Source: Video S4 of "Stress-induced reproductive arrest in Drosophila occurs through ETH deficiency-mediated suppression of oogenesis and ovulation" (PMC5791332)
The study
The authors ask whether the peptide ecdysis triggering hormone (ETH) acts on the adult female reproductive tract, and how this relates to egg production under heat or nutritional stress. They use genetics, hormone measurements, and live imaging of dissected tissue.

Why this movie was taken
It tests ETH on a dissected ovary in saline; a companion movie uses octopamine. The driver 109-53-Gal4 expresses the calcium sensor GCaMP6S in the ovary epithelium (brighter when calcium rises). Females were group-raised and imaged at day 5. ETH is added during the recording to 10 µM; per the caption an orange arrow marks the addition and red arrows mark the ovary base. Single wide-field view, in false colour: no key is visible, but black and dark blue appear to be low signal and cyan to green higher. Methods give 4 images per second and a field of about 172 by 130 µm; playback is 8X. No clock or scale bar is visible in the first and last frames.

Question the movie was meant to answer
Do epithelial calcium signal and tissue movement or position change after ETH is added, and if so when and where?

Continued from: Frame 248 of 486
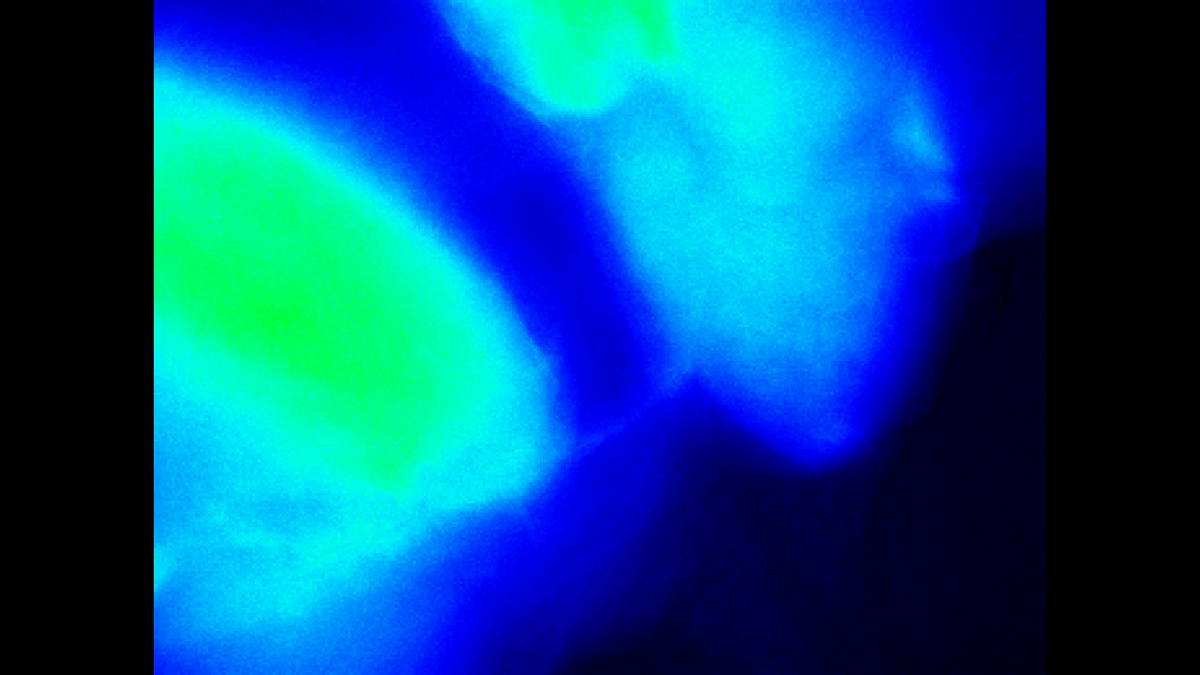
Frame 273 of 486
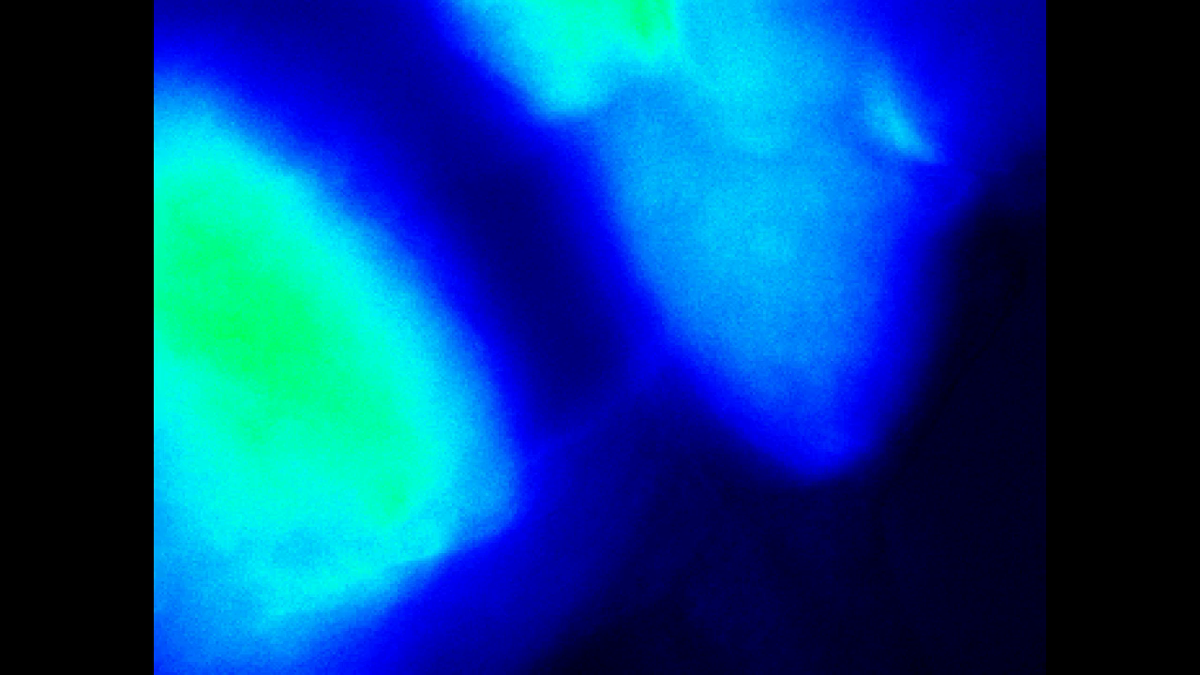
The ovary pulls again and again, roughly once a second, instead of completing one contraction. If each frame is one acquired image, about six pulls follow in little more than six seconds. Each draws the end of the oval body toward the lobe, shortens and brightens the strand, and lets go within about half a second or less; at four images per second some could be missed. The oval body falls back farther after successive pulls, so by the end it has retreated by several microns, the cleft is wider, the strand is long and faint and the lobe's notch has smoothed out. Rhythmic sheath contraction probably explains this, although a pull from outside the view could also move the parts. In other work, the sheath of isolated ovaries contracts in bouts, averaging about six contractions a minute (PMC1526757), so this would be a dense bout.

GCaMP6S brightens with each pull in the base tissue, the lobe and the oval's margin near the strand, then dims, often within one frame. The oval's interior hardly changes and ends slightly dimmer, so it does not clearly join the response. Such fast swings are mostly what bunching and focus would give. The base tissue stays well above rest even between pulls, which leaves room for a slower calcium rise. Whether ETH acts directly or through octopamine remains open.

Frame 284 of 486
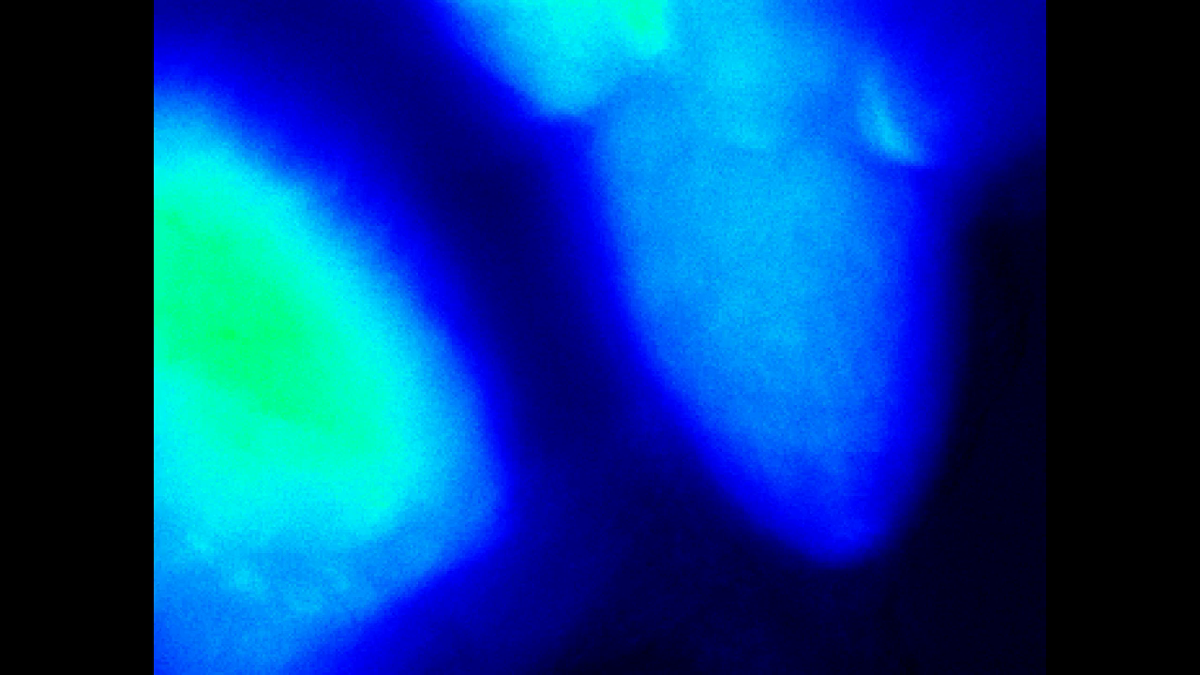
The ovary's pulling bout continues with three more pulls in quick succession, then lets go. Within about 1.5 seconds, if each frame is one acquired image, the oval body and the strand across the cleft tighten strongly, then weakly, then strongly again. Finally the strand fades from view, the cleft opens and the lobe's notch smooths out. Repeated pulling and release fit rhythmic sheath contractions, although a pull from outside the view could look similar.

GCaMP6S brightens and dims with each pull. It dims faster than this slow sensor would normally report calcium clearance, and the haze changes too, so focus, tissue bunching or excitation probably contributes.

The lobe's tip advances through these cycles, fastest at the end, by about 16 microns in all. As the last pull releases, texture inside the lobe moves along with the tip by about the same amount, while the seam at the lobe's upper end hardly shifts. The lobe therefore seems to slide out from beneath the neighbouring tissue as one body. If it is an egg chamber in its sheath, ring-like muscle behind it could be pushing, since ovariole muscle runs around the tube and not along it (PMC1526757), or a hold on it could be easing. No egg is seen leaving.

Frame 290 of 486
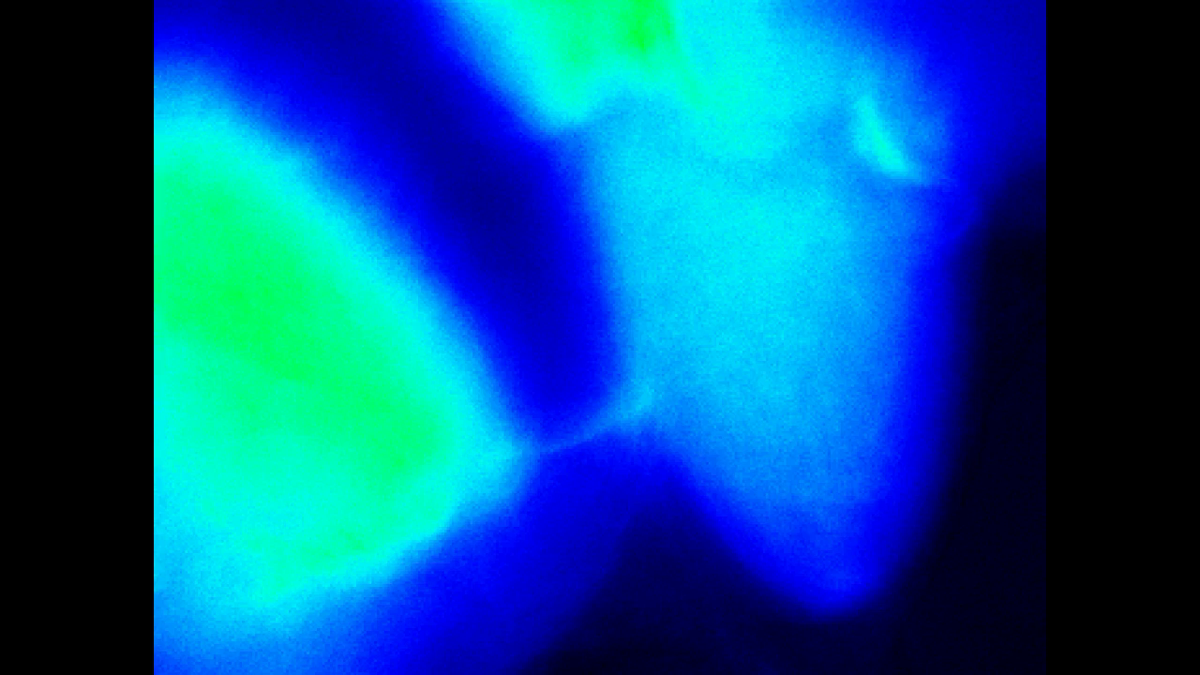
The ovary pauses, then tenses again. For about three-quarters of a second, if each frame is one acquired image, no strand crosses the cleft and GCaMP6S stays low. The lobe still advances about 5 microns, tip and interior together, while the fold on its far margin nearly stays put, so the lobe keeps sliding tipward as one body. This slide without visible tension across the cleft suggests that the lobe's own sheath pushes it, or that a hold on it has eased. In one frame step the strand and notch then reappear, as the oval body and the lobe's near margin draw together by several microns. The strand is probably a lasting sheath connection that slackens or leaves focus between contractions. The lobe goes on sliding while this tension builds, so the pull across the cleft does not stop it.

GCaMP6S rises with the pull in the oval body, base tissue and lobe, continuing for about half a second. That could be epithelial calcium, but the haze brightens too, leaving tissue bunching, focus or excitation possible. The repeated pull strengthens the case for rhythmic contraction.

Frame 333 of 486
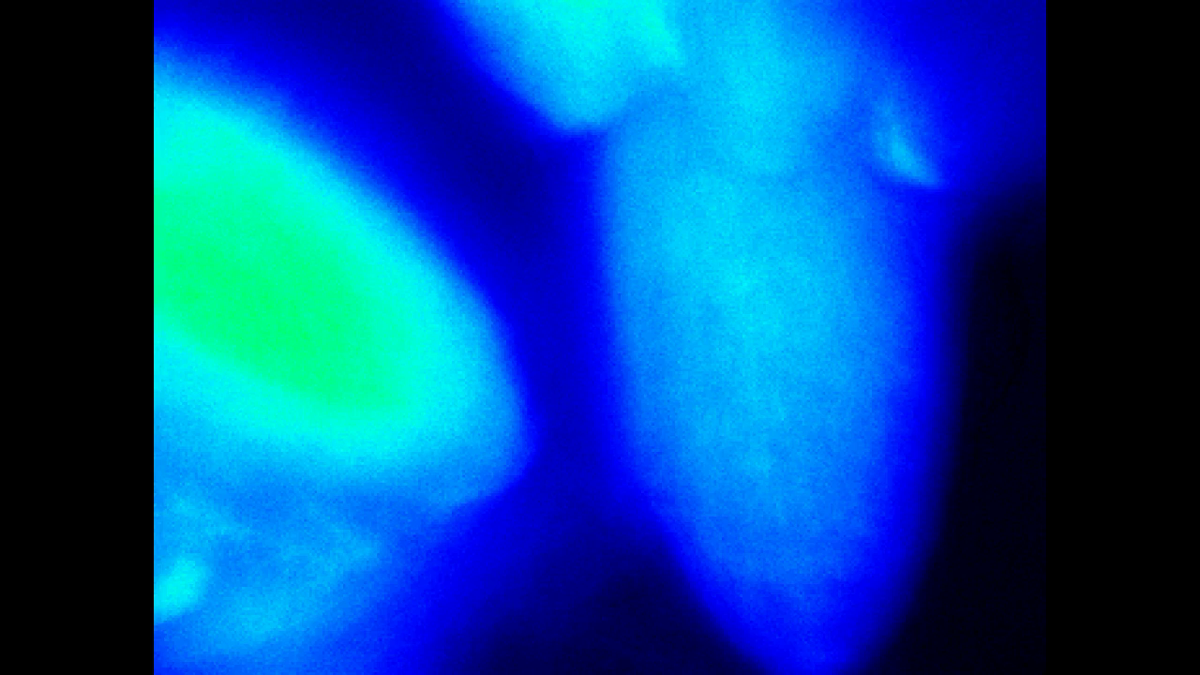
The ovary makes one more weaker pull, releases it and then becomes much quieter, so the contractions look more like a short burst than a steady rhythm. If each frame is one acquired image, the strand fades and the notch smooths out within about three seconds, while the lobe's tip advances roughly 12 microns in 4.5 seconds to the edge of view. Late in this advance the lobe's interior moves exactly with its tip and the upper seam stays put, so the whole chamber slides farther out; it is not being stretched.

The oval body then moves back toward the cleft by nearly 10 microns, mostly in small steps over the next few seconds, before holding still. Streaked tissue, perhaps folded sheath or a neighbouring egg chamber, slides into view beneath it. No strand spans the cleft during this return, so it could be recoil or weak muscle tone.

GCaMP6S dims in the base tissue, lobe and oval body during release and does not clearly recover, although the base and lobe remain some 7 to 8% above their level before the movement began. Calcium clearance could contribute to the fall, but so could unbunching or loss of focus. No egg leaves, so contraction has not visibly led to ovulation here.

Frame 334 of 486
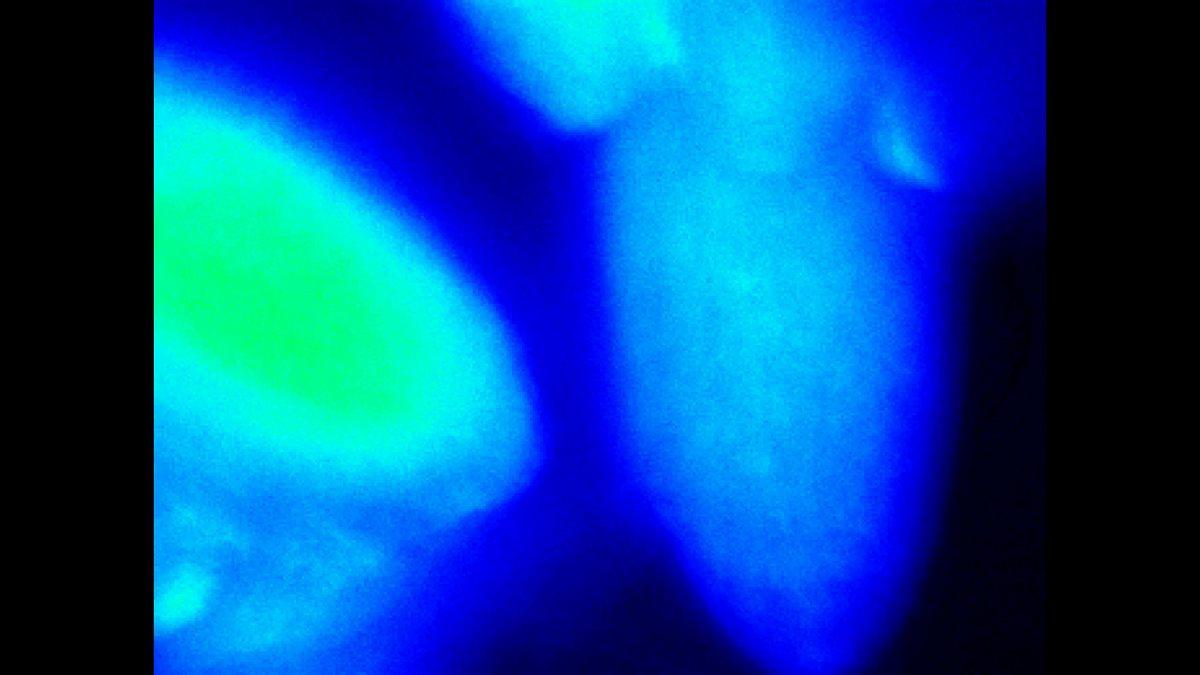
The ovary's quiet spell may be ending. The oval body moves about two microns toward the cleft in one frame step, probably a quarter of a second, after roughly three seconds of holding still; the jerk resembles the small steps by which it returned earlier. The streaked tissue beneath it shifts slightly the same way, while the lobe's near margin, fold and tip stay put, so the cleft narrows almost entirely from the oval's side. Sheath muscle around the oval body is probably starting to shorten, although a pull from outside the view or a cut could also explain the step. No taut strand or notch has reappeared, so tension has not visibly reached the lobe.

GCaMP6S brightens slightly in the oval body, lobe and base tissue, but the haze in the cleft brightens too. A small epithelial calcium rise is possible, yet a focus or excitation change fits as well. If the pull builds, my "short burst" was only a pause between contractions.

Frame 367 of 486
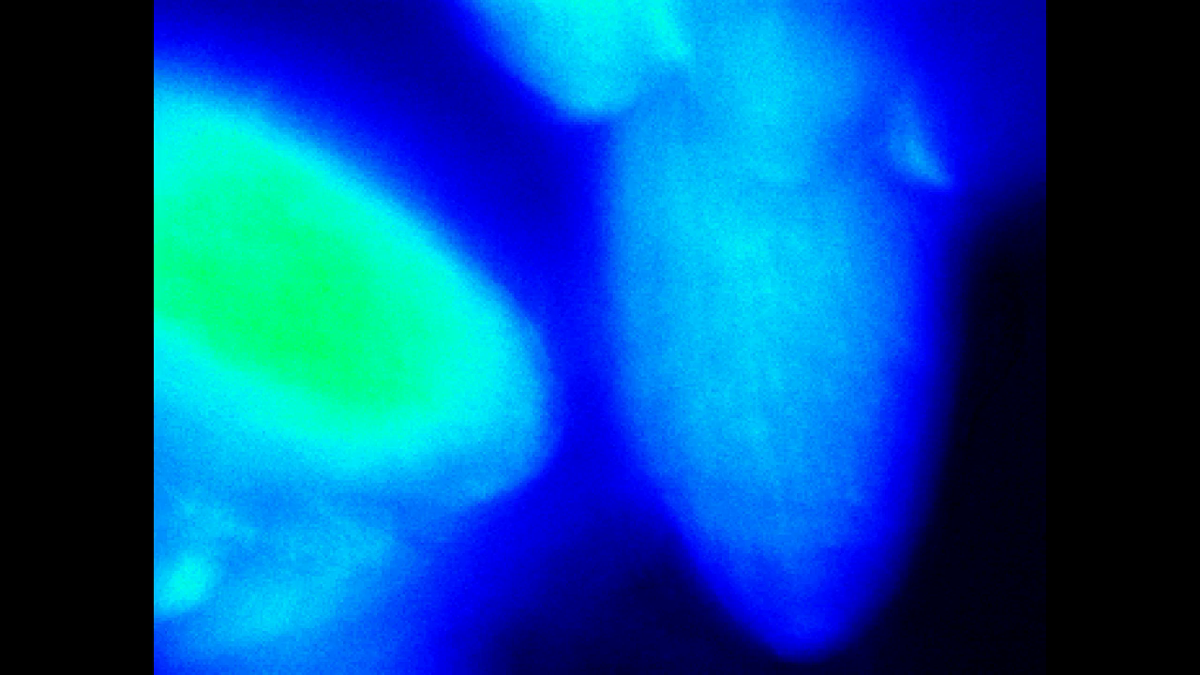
The ovary doesn't build the faint pull I flagged last time into another strong contraction; instead, the oval body advances in two more small jerks and stops. Over roughly the first two to three seconds of about eight, if each frame is one acquired image, these steps carry it another four microns toward the cleft, after which it roughly holds. No taut strand or notch returns. Small, spaced jerks fit weak twitches of the sheath around the oval.

The lobe meanwhile slides back: its tip withdraws about four microns, mostly later. The texture throughout its interior moves back by the same amount, while the seam near its upper end hardly shifts, so the chamber retreats as one body without shortening. That partly reverses its earlier outward slide. A gradual rise in tone around the chamber, or elastic recoil of the sheath, would probably explain it.

GCaMP6S stays near its previous level in the oval body, lobe and base tissue, with no spreading wave. These small movements therefore proceed without a clear epithelial calcium rise, and the brightening last time gains no support as a calcium onset.

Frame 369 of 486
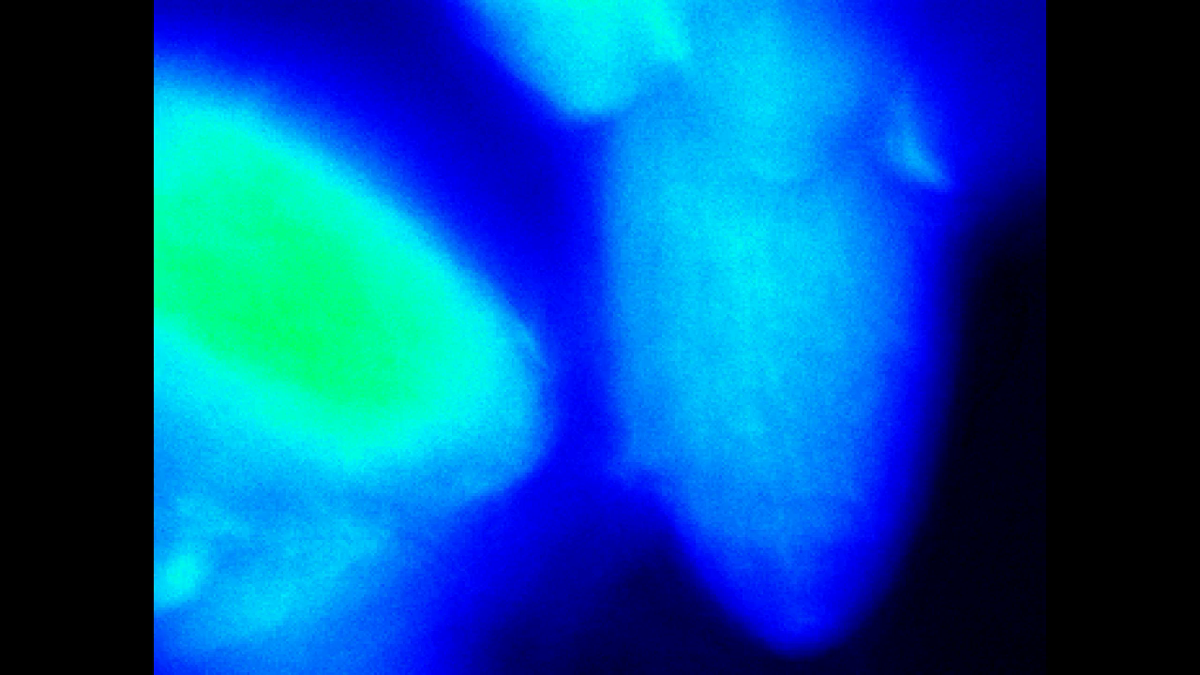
The ovary breaks its slow tightening with a brief pull, probably a sheath twitch lasting under half a second if each frame is one acquired image. In the first step, the oval body jumps about two or three microns into the cleft, and the notch reappears on the lobe's near margin, with faint haze reaching across to it. In the next, the oval body slips back to about its starting position, but the notch remains and a thin fold shows along the oval's margin. The lobe's tip barely moves, so the pull acts mainly across the cleft. The lasting notch suggests that some tension remains, although a displaced fold of sheath could look the same.

GCaMP6S brightens in the oval body, lobe, base tissue and haze, then falls most of the way back in one step. That is as fast as the quickest clearance reported for sensors of this family (PMC5138832), so bunching, focus or excitation fits better. Contractility has therefore resumed after a pause, rather than ending with the first burst.

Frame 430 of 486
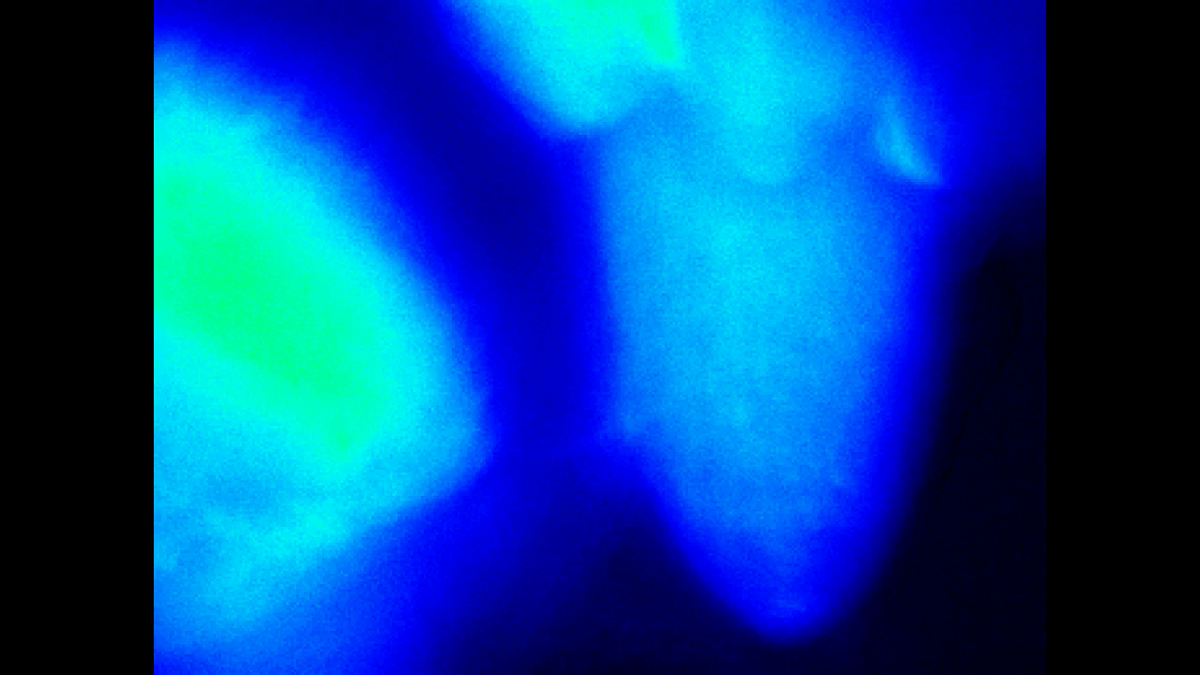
The ovary twitches once more, falls quiet, then starts a new bout of brief pulls while the oval body backs away. If each frame is one acquired image, a second twitch follows the last within half a second, briefly drawing a wisp of strand to the notch, and the notch then smooths away over a few seconds. For about ten seconds nothing pulls: the lobe's tip draws back about four microns in all and nearly stops, and the oval body slowly retreats.

Over the last four seconds or so, pulls recur. Each brings back the notch and a faint strand within a frame or two, and sharpens the oval's rounded end into an angle pointing along the strand; then it lets go. One is under way as this interval ends. The oval nevertheless finishes about 11 microns farther back, with the cleft wide open. So the notch marks active tension along the sheath connection, even when the parts are not drawn close, and the oval is probably also being pulled or recoiling the other way.

GCaMP6S brightens with each pull, by roughly 10 to 15% in the base tissue and several percent in the lobe, and falls back within a second or less. Epithelial calcium could contribute, but bunching and focus suit such short flashes better. No egg leaves.

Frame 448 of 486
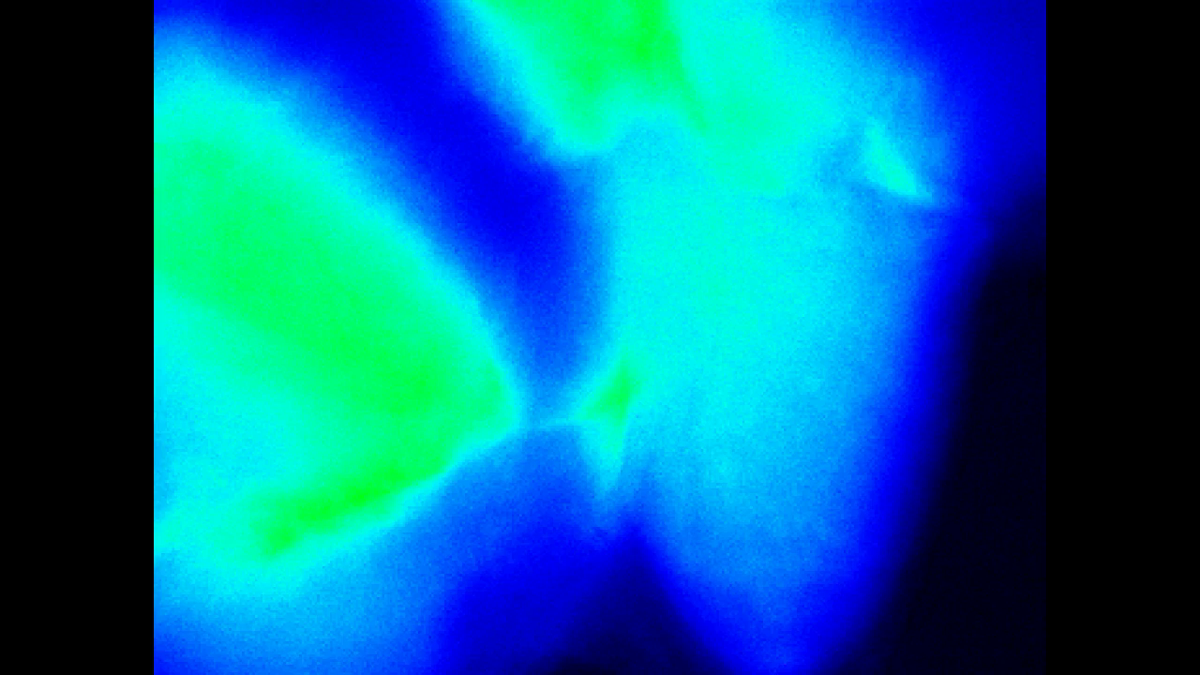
The ovary contracts strongly again, so its contractility persists in bouts after ETH. If each frame is one acquired image, the notch and band first release for two to three seconds, and the oval's end rounds off. A run of weaker pulls, about half a second apart, then brings back the strand and notch over about 1.5 seconds. In the final frame step the oval jumps about six microns into the cleft, the strand tightens and a bright fold is drawn out of the lobe's near margin. Small pulls thus precede the large one, as expected if sheath muscle first takes up slack or recruits more fibres. The base tissue and far fold shift tipward, and the lobe's tip advances as well.

GCaMP6S brightens a little with each weak pull, then sharply everywhere in that one step, especially in the base tissue, strand junction and oval's margin. Brightening across the lobe's interior could include epithelial calcium, but the tissue moves and the cleft haze brightens in the same quarter second, so bunching, focus or excitation probably accounts for much of it. No egg leaves.

